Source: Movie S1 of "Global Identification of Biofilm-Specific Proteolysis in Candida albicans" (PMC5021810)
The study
The authors profile proteases secreted by the fungus Candida albicans grown as biofilms (surface-attached communities) or as planktonic (suspension) cells, and use deletion strains to test whether the secreted aspartyl proteases Sap5 and Sap6 have a role in biofilm formation.

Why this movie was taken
It follows four strains over time in a BioFlux microfluidic chamber under flow, chosen to mimic flow across an intravascular catheter. Labelled panels: wild-type reference SN250 (top left), sap5Δ/Δ (top right), sap6Δ/Δ (bottom left), sap5/6ΔΔ/ΔΔ double deletion (bottom right). Cells were seeded in Spider medium, left to adhere for 20 min at 37°C, washed with flowing medium at 1 dyne/cm² for 5 min, then filmed for 12 h at 37°C under flow at 0.5 dyne/cm². Transmitted light (bright-field/phase contrast), 20× objective, no fluorescent marker; one image every 5 min. About 145 distinct images, each repeated about five times in the file. No clock or scale bar is visible in the frames shown.

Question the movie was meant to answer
How does growth on the chamber surface proceed over 12 h under flow in each strain, and does it differ between the strains?

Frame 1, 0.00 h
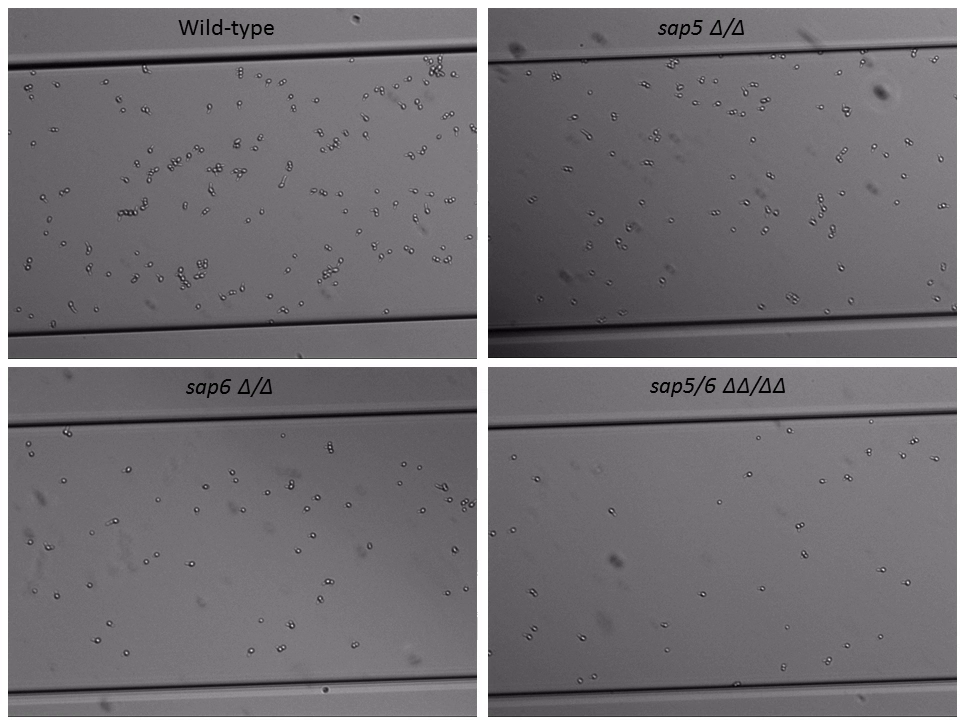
Candida albicans is starting a biofilm here from single yeast cells that have stuck to the floor of a flow channel. From other work, yeast adhere through cell-wall adhesins, and warmth and Spider medium then trigger germ tubes that elongate into hyphae. The hyphae interlace, bud off further yeast and become embedded in secreted matrix. Sap5 and Sap6 are secreted aspartyl proteases linked to hyphal growth and biofilms; they might process surface proteins or release nutrients, but this unlabelled movie cannot show their activity. It tests whether losing one or both changes how well cells hold on and fill the surface against continuous shear.

At this point all four strains are at the founder stage, with mostly round or budded cells, singly or in small clusters, and no hyphal network. Many cells in every strain, including the double mutant, already carry a short projection. These are probably young germ tubes begun during the warm adhesion step, although small buds could look similar. The founder populations are unequal: wild type holds roughly 150 cells, sap5Δ/Δ about 90 to 100, sap6Δ/Δ about 60, and the double mutant only about 40 to 45. That ordering fits weaker adhesion without the proteases, yet one field per strain cannot exclude uneven seeding, and later coverage must be judged against these different starting numbers.

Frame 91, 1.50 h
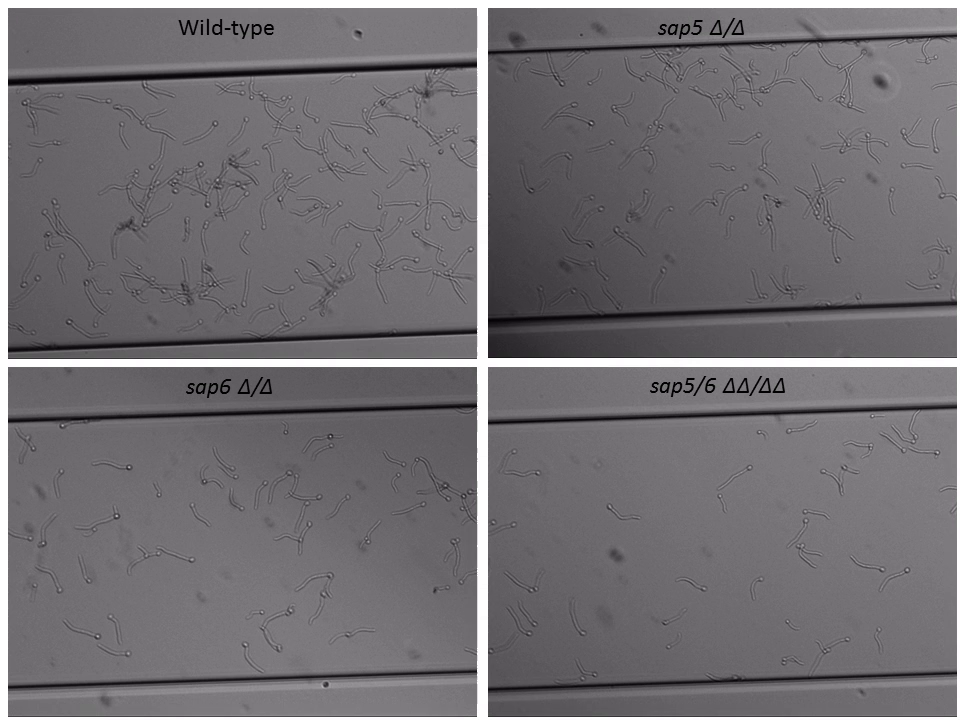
Nearly all the attached yeast have switched to hyphal growth, in all four strains. Germ tubes are widespread by about 0.5 h and then lengthen steadily, reaching roughly five to seven mother-cell diameters while the round mother cell stays at one end. In other work, warmth and nutrient cues act through Ras–cAMP signalling and Efg1, and Cdc42 and the Spitzenkörper focus secretion of wall material at the tip; this narrow, one-ended extension fits that.

Tubes point in many directions, so shear is not imposing one growth axis. Most founders hold their places, so adhesion withstands the flow. Wild-type hyphae already cross, and its densest clusters darken and blur, probably as filaments rise off the floor; sap5Δ/Δ shows smaller tangles.

Mutant tubes are of similar length to wild type, so neither Sap5 nor Sap6 is needed for germination or early extension. The sparser cover in sap6Δ/Δ and the double mutant mainly reflects fewer founders.

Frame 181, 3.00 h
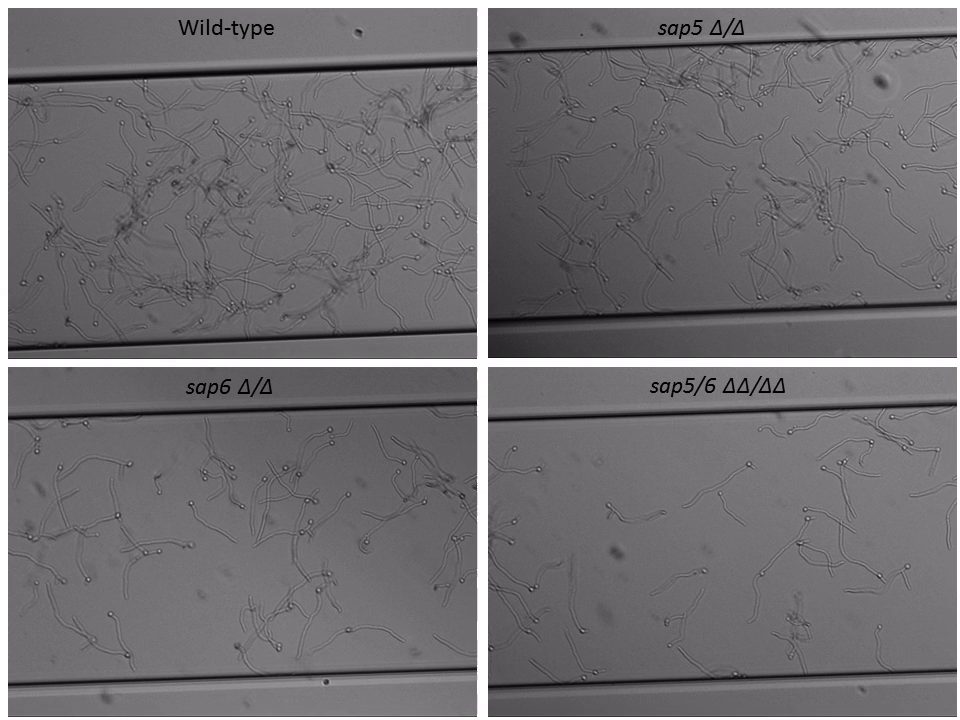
The hyphae have roughly doubled in length, and growth is turning separate germlings into a network. Round mother cells mostly stay put while filaments lengthen from one end, consistent with continued tip extension, although a few mothers now seem to carry a second tube. Assuming 5 µm yeast, that is about 20 to 25 µm per hour, close to the 0.35 µm per minute (21 µm per hour) reported for other *C. albicans* filaments (PMC8546852).

Wild type builds the densest mesh because its many founders bring tips into contact. Its clusters spread into blurred filaments whose free ends shift between frames, supporting growth off the floor into the flow. sap5Δ/Δ is also interlacing, especially along one channel wall. sap6Δ/Δ and the double mutant grow comparably long hyphae, but most remain separated by bare surface, so founder density still best explains the gap.

Not every germling keeps its grip. In the double mutant, a germling near the lower wall leaves its place between about 2.3 and 2.5 h, and a compact clump appears on the filaments it had touched. It has probably lost its hold on the floor and been folded onto its neighbours by the flow, so contact between filaments can retain a cell that its own adhesion no longer holds.

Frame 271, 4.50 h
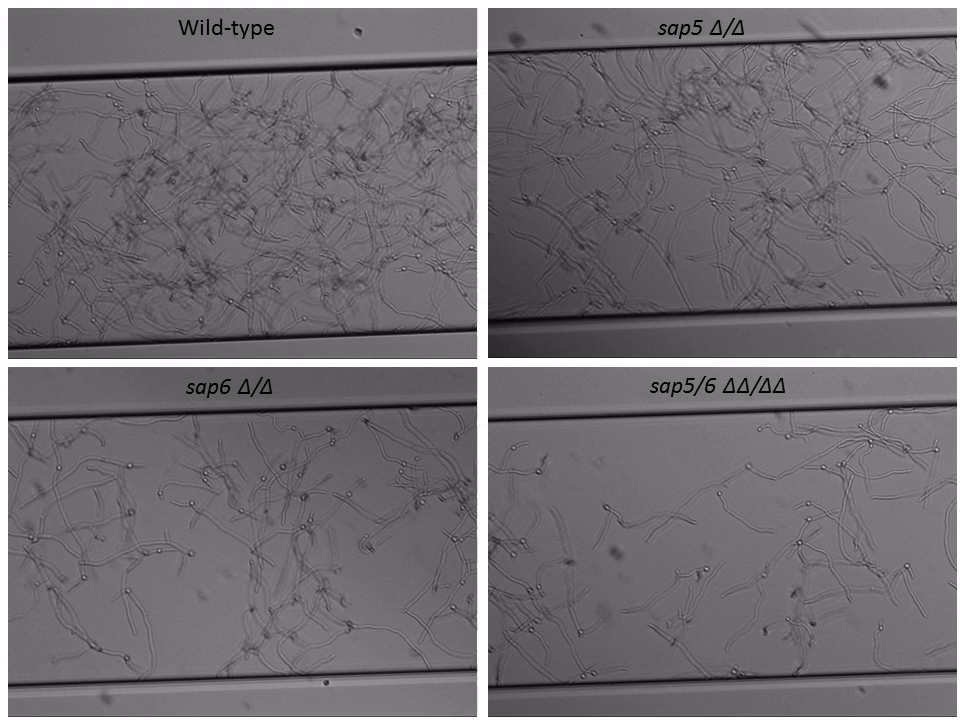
The hyphae now add growing ends as well as length, and this speeds the filling of the surface. In the sparse double mutant, where single germlings can be followed, several mother cells have sent out a second tube opposite or beside the first, and some new tubes reach neighbouring germlings. From other work, hyphal cells can also branch behind the tip, once septins and Cdc42 mark a new growth site; some of the short side filaments in sap6Δ/Δ are probably such branches.

Wild type gains most in depth. Its tangles merge across the channel, and blurred filaments gradually hide many founders, so more growth now lies above the focal plane and floor cover understates it. sap5Δ/Δ follows with a connected mesh, while sap6Δ/Δ links its germlings into strands.

The double mutant keeps large bare areas, yet its hyphae extend and new tubes form without either protease. Fewer founders still explain much of its deficit; a milder growth defect cannot be excluded.

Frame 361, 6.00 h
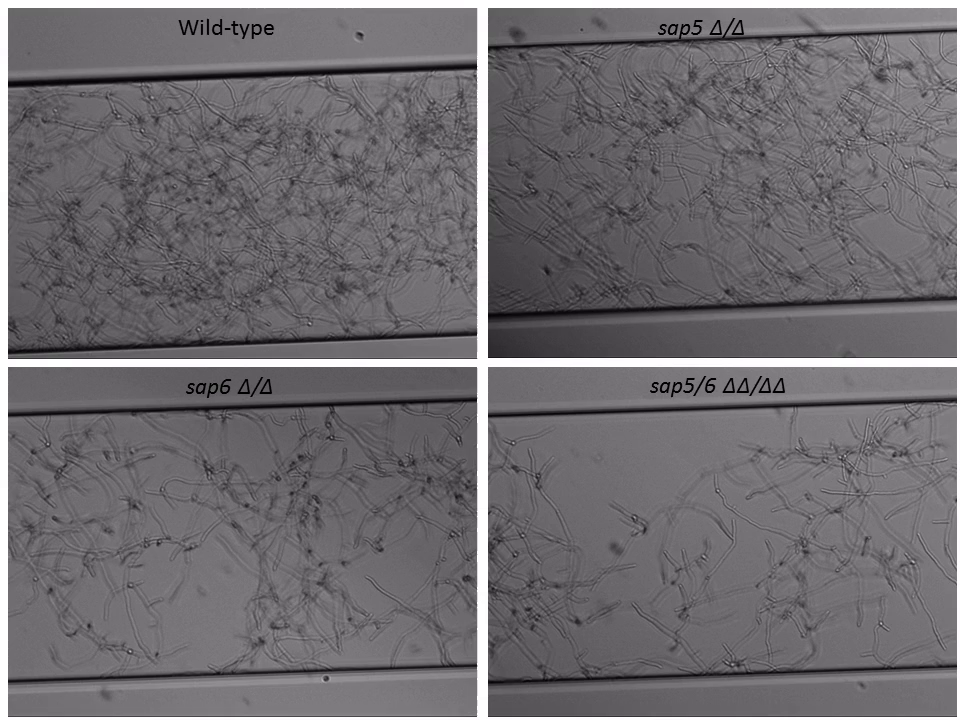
Branching and continued extension are now thickening the network faster than new floor is colonised. Short filaments multiply around older hyphae and mother cells in all four strains. Most are probably branches or second tubes, though lateral yeast buds viewed end-on could look similar among the dark spots.

Wild type closes most of its gaps and layers more filaments above the floor. sap5Δ/Δ now covers much of its channel with crossing hyphae, so loss of Sap5 alone does not prevent network formation. sap6Δ/Δ thickens existing strands around a persistent clearing, and the double mutant forms denser local tufts with a large bare area.

In the double mutant, a long central hypha that lay flat has blurred and bowed, and an isolated germling nearby has shifted. Both have probably partly lost their hold, which might reflect weaker adhesion or simply drag on filaments with few neighbours to brace them.

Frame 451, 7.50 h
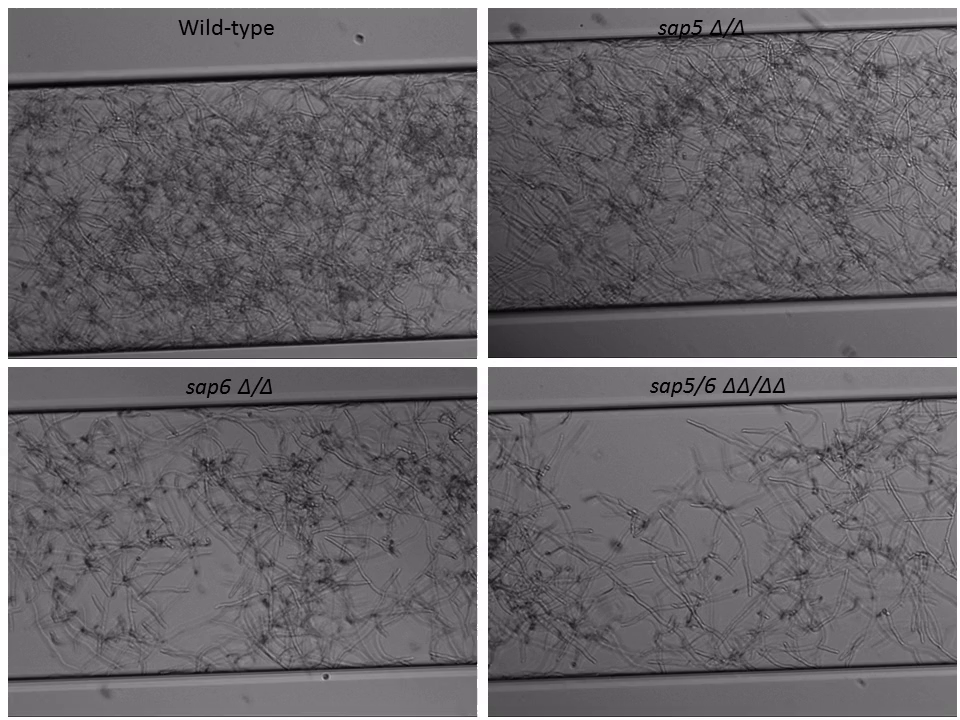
Each network is now multiplying its growing ends, so biomass rises quickly even where few cells founded it. Wild type gains mostly in depth: its filaments merge into an almost continuous mat with dark, blurred knots, leaving only small open patches near the walls. sap5Δ/Δ closes many gaps too and is approaching the same state.

The sparser mutants show the process more clearly. In sap6Δ/Δ, tufts of short new filaments sprout around older hyphae and reach into the clearing. In the double mutant, straight new hyphae cross floor that was bare at 6 h, and tangles at both ends of the field thicken. Continued branching without either protease argues against a severe growth block and fits a delay caused largely by fewer founders.

The double mutant's bowed hypha has not been lost. It still arches, out of focus, across the bare floor, while new filaments sprout around it and tie it to its neighbours. The germling that had shifted also remains attached and is joined into the same strands. Filaments that loosen from the floor are therefore held by the network here, with no sign of widespread detachment. Matrix, which could help hold these networks, is invisible.

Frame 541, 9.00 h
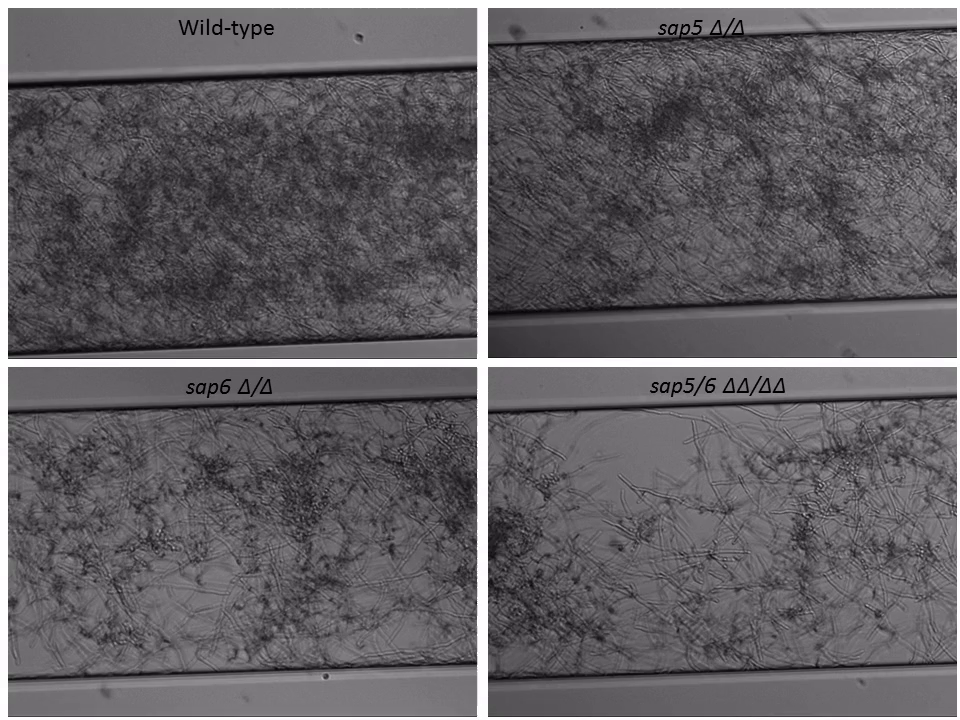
Besides extending and branching, the older parts of the networks now appear to be producing yeast. In sap6Δ/Δ and the double mutant, where filaments can still be resolved, clusters of small round cells swell around older hyphae from about 8.3 h, while many straight tips stay bare. In other work, hyphae bud lateral yeast from segments behind the tip, and these cells can disperse from biofilms under flow (PMC2847914). The gradual, local build-up around filaments favours budding over capture of drifting cells, although single buds cannot be followed inside the crowd. Many of these cells stay in place under flow.

The wild-type knots merge into a dark, nearly continuous mat, so its gain is mainly thickness, and any yeast are hidden. sap5Δ/Δ follows, with darkening patches over a crossed mesh. sap6Δ/Δ threads more hyphae through its clearing. The double mutant builds a dense mound at one end but keeps bare floor beside one wall, so it is patchy and delayed rather than arrested.

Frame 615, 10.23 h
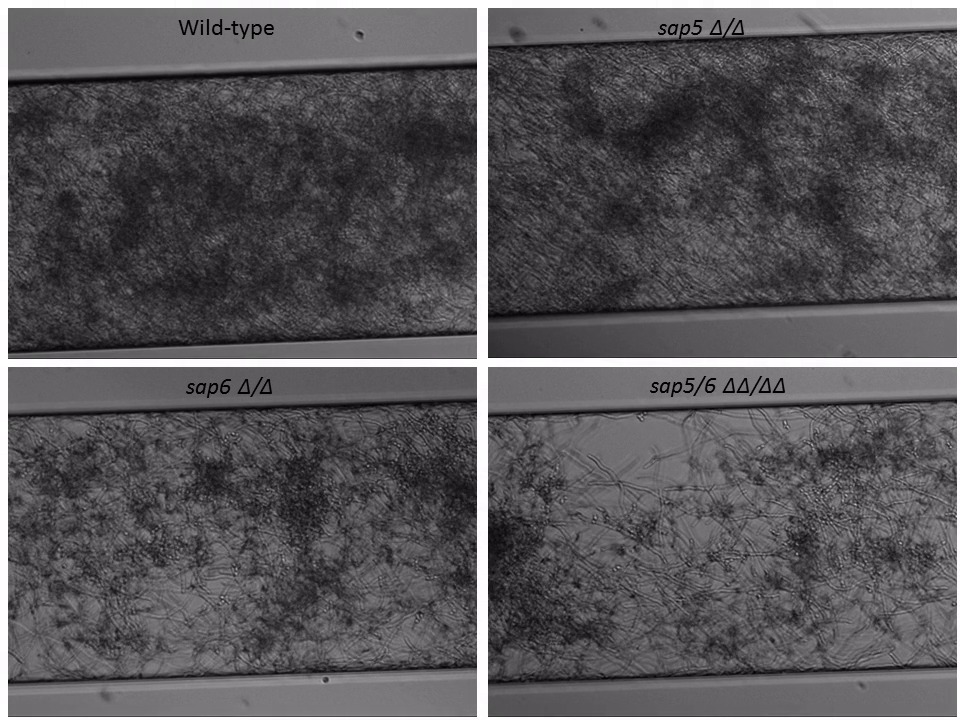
Biomass is now accumulating mainly as thickness where the floor is already covered, and as new yeast where it is not. In sap5Δ/Δ, filaments steadily fill the last open mesh and the separate dark patches join into broad bands, bringing it close to the wild-type state. Wild type darkens further and loses resolvable filaments, so its remaining growth is largely hidden. Many sap5Δ/Δ filaments share an oblique slant off the channel axis. A similar slant is strong in wild type, and this oblique lighting gives even round cells a directional look, so shading explains it at least partly.

sap6Δ/Δ clusters enlarge with more round cells and encroach on its clearing. In the double mutant, round cells multiply along central hyphae, probably by lateral budding. Beside the upper wall the source is different: at about 9.6 h a small group of round cells appears on floor that was empty 5 to 10 minutes earlier, slides about ten cell diameters along the channel within ten minutes, and then lodges next to the wall. These are free yeast being carried and recaptured, so the sparse network is exchanging cells as well as budding them; whether they came from this biofilm or from farther along the channel cannot be seen. The bare patch shrinks but persists. No large piece peels away in any strain, so the networks themselves still hold without either protease.

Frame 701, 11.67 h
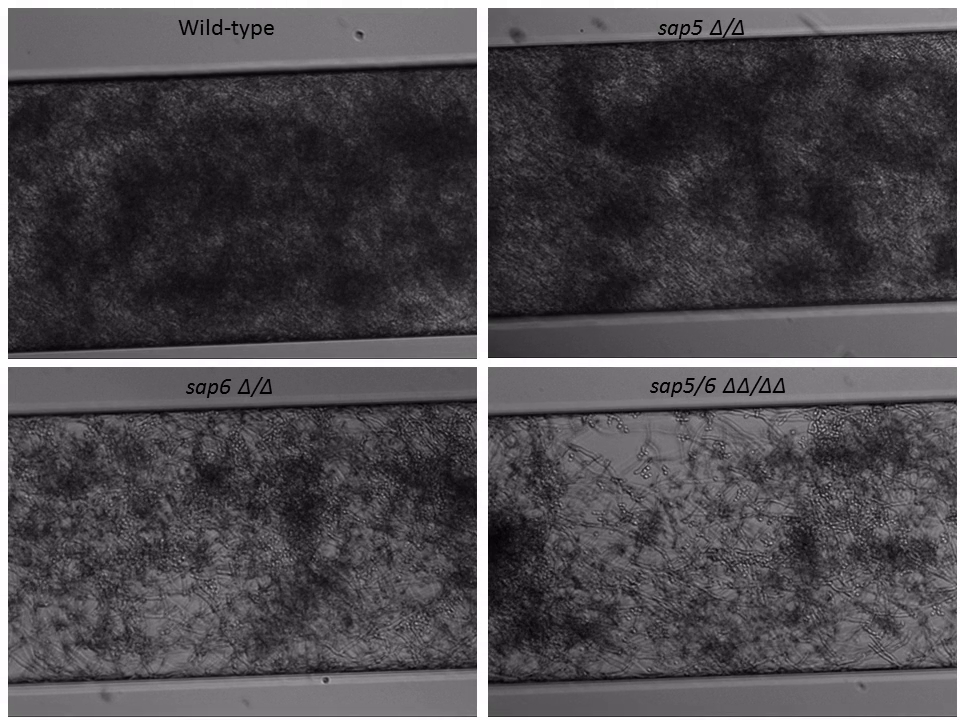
Yeast now spread as loose cells as well as building up in place. In the double mutant, pairs and small groups of round cells emerge from the denser end at about 10.4 h and creep across the bare floor beside the upper wall, nearly all the same way along the channel. One pair covers roughly 17 cell diameters in an hour without touching a filament, and groups of three or more follow. Most of the yeast gathering there are therefore arrivals, though some may bud on the way. In other work *C. albicans* yeast roll over a surface under flow before adhering firmly (PMC6707306), which fits this slow, halting travel. The direction is opposite to that of the group that slid in at 9.6 h, and that group now drifts back too, so the local flow has probably weakened or changed. Yeast clusters inside the networks mostly stay put.

sap6Δ/Δ fills more of its clearing until about 11.2 h, then stops darkening, and the double mutant's gain slows. Wild type becomes almost opaque and sap5Δ/Δ's dark bands broaden at an undiminished pace. The channel surroundings keep nearly the same brightness, so this is added biomass rather than fading light. Since wild type passed the same density near 9.4 h without slowing, fewer founders alone do not explain the stall. Detachment balancing growth, poorer supply of medium and slower growth all remain possible.

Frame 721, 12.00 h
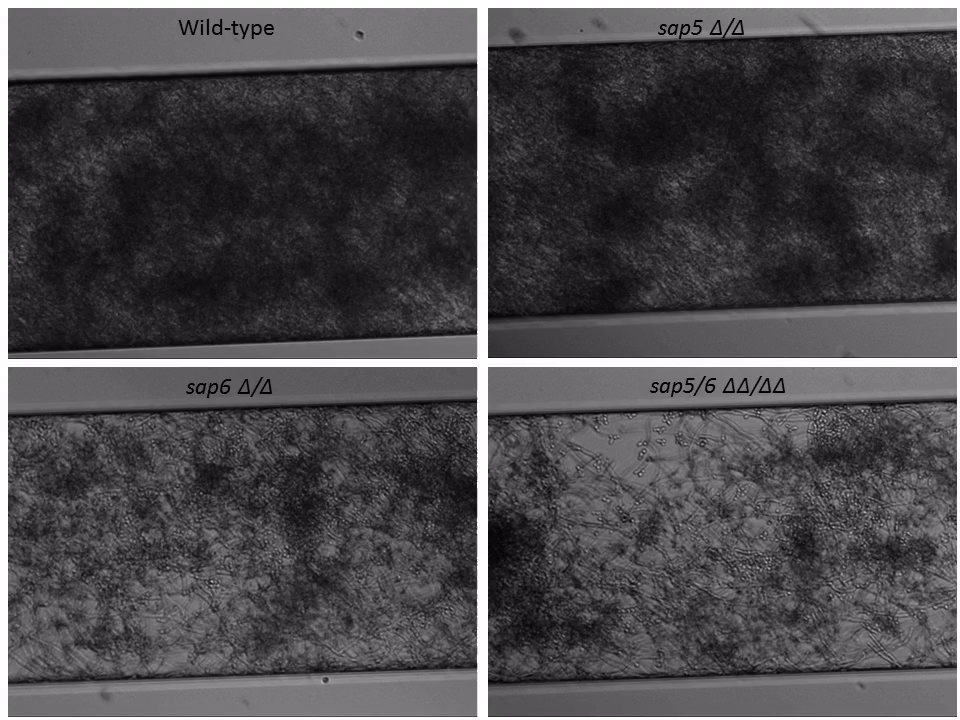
The four networks end in different states. *sap5Δ/Δ* still gains clearly, its dark bands broadening into the paler mesh as filaments and perhaps yeast accumulate in depth. Wild type also keeps darkening, though its mat is too opaque to resolve the added layers. *sap6Δ/Δ* gains almost nothing, extending its stall since about 11.2 h, and the double mutant gains very little. In the double mutant, loose yeast continue to collect on the bare patch beside the upper wall, with small groups still changing place, so they are only weakly held. No network visibly collapses.

Over 12 h, every strain germinates, forms a network and holds it against flow, so neither protease is indispensable. Wild type began with nearly four times as many founders as the double mutant, about two doublings. Light loss through the networks, a rough measure of biomass, doubled every 1.1 to 1.5 h in all four strains during the main rise, so that deficit alone predicts a lag of about 2 to 3 h; the double mutant trails wild type by 2.0 to 2.4 h. Unequal founding is therefore enough to explain most of the delay, whether it came from weaker adhesion or uneven seeding. It does not explain why *sap6Δ/Δ* and the double mutant stall at the end, which needs replicate, equally seeded channels with flow monitored.

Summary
*Candida albicans* builds a biofilm here from attached yeast that become hyphae, interlace and then thicken. At 0 h the founders are mostly round or budded cells, many already with a short projection. By 0.5 h germ tubes are widespread in all four strains, and by 3 h long hyphae cross wherever founders are close. Extra tubes from mother cells and probable branches multiply the growing ends from about 4.5 h. By 7.5 h wild type forms an almost continuous mat and *sap5Δ/Δ* a dense mesh, while *sap6Δ/Δ* and the double mutant keep clearings. From about 8.3 h, round cells multiply along older hyphae in these sparser networks, probably by lateral budding. In the double mutant loose yeast also arrive from 9.6 h and creep over bare floor from 10.4 h. By 12 h wild type is nearly opaque, *sap5Δ/Δ* is close behind, *sap6Δ/Δ* is mostly covered but has stopped thickening since about 11.2 h, and the double mutant retains bare floor. No network visibly collapses. Adhesin, matrix and protease activity cannot be seen in these unlabelled images.

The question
Partly answered. Biofilm growth differs visibly: wild type is fastest and, by the end, is followed by *sap5Δ/Δ*, *sap6Δ/Δ* and the double mutant (10.23 and 12.00 h). Neither protease is essential for germination, early extension or network formation under flow (3.00 and 7.50 h). Founder numbers follow the same order at 0 h, which fits weaker adhesion or uneven seeding. During the main rise, light loss through the networks doubles every 1.1 to 1.5 h in all strains, and the double mutant lags wild type by 2.0 to 2.4 h, about what its nearly fourfold founder deficit predicts. Founder number can therefore explain most of the delay. It does not explain the last hour, when *sap6Δ/Δ* stalls and the double mutant slows at densities that wild type and *sap5Δ/Δ* passed without slowing. One field per strain cannot separate detachment, changed flow and slower growth.

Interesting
1. In the double mutant, yeast move as free groups across bare floor. One group slides in and lodges at about 9.6 h; from 10.4 h others creep the opposite way at roughly 17 cell diameters an hour. Such yeast could seed bare surface downstream, and the change of direction suggests that the flow itself changed. Confidence in the movement is high, in its origin low. Tracer beads and a yeast-specific reporter would test it.

2. *sap6Δ/Δ* stops thickening at about 11.2 h and the double mutant nearly so, while wild type and *sap5Δ/Δ* continue. Loss of Sap6 might limit late accumulation or raise detachment, or medium supply may have faltered in those channels. Confidence in the plateau is high, in its cause low. Monitored flow, collected effluent and a *SAP6* add-back would test this.

3. *sap6Δ/Δ* and the double mutant show abundant round cells by 10.23–12.00 h, whereas *sap5Δ/Δ* looks mainly filamentous at 7.50–10.23 h. Loss of Sap6 might shift the balance toward yeast, or sparse networks might simply reveal them; round bright bodies at thin margins of *sap5Δ/Δ* after 11 h may be yeast too. Confidence in a strain difference is low. Equal seeding and confocal imaging would test it.

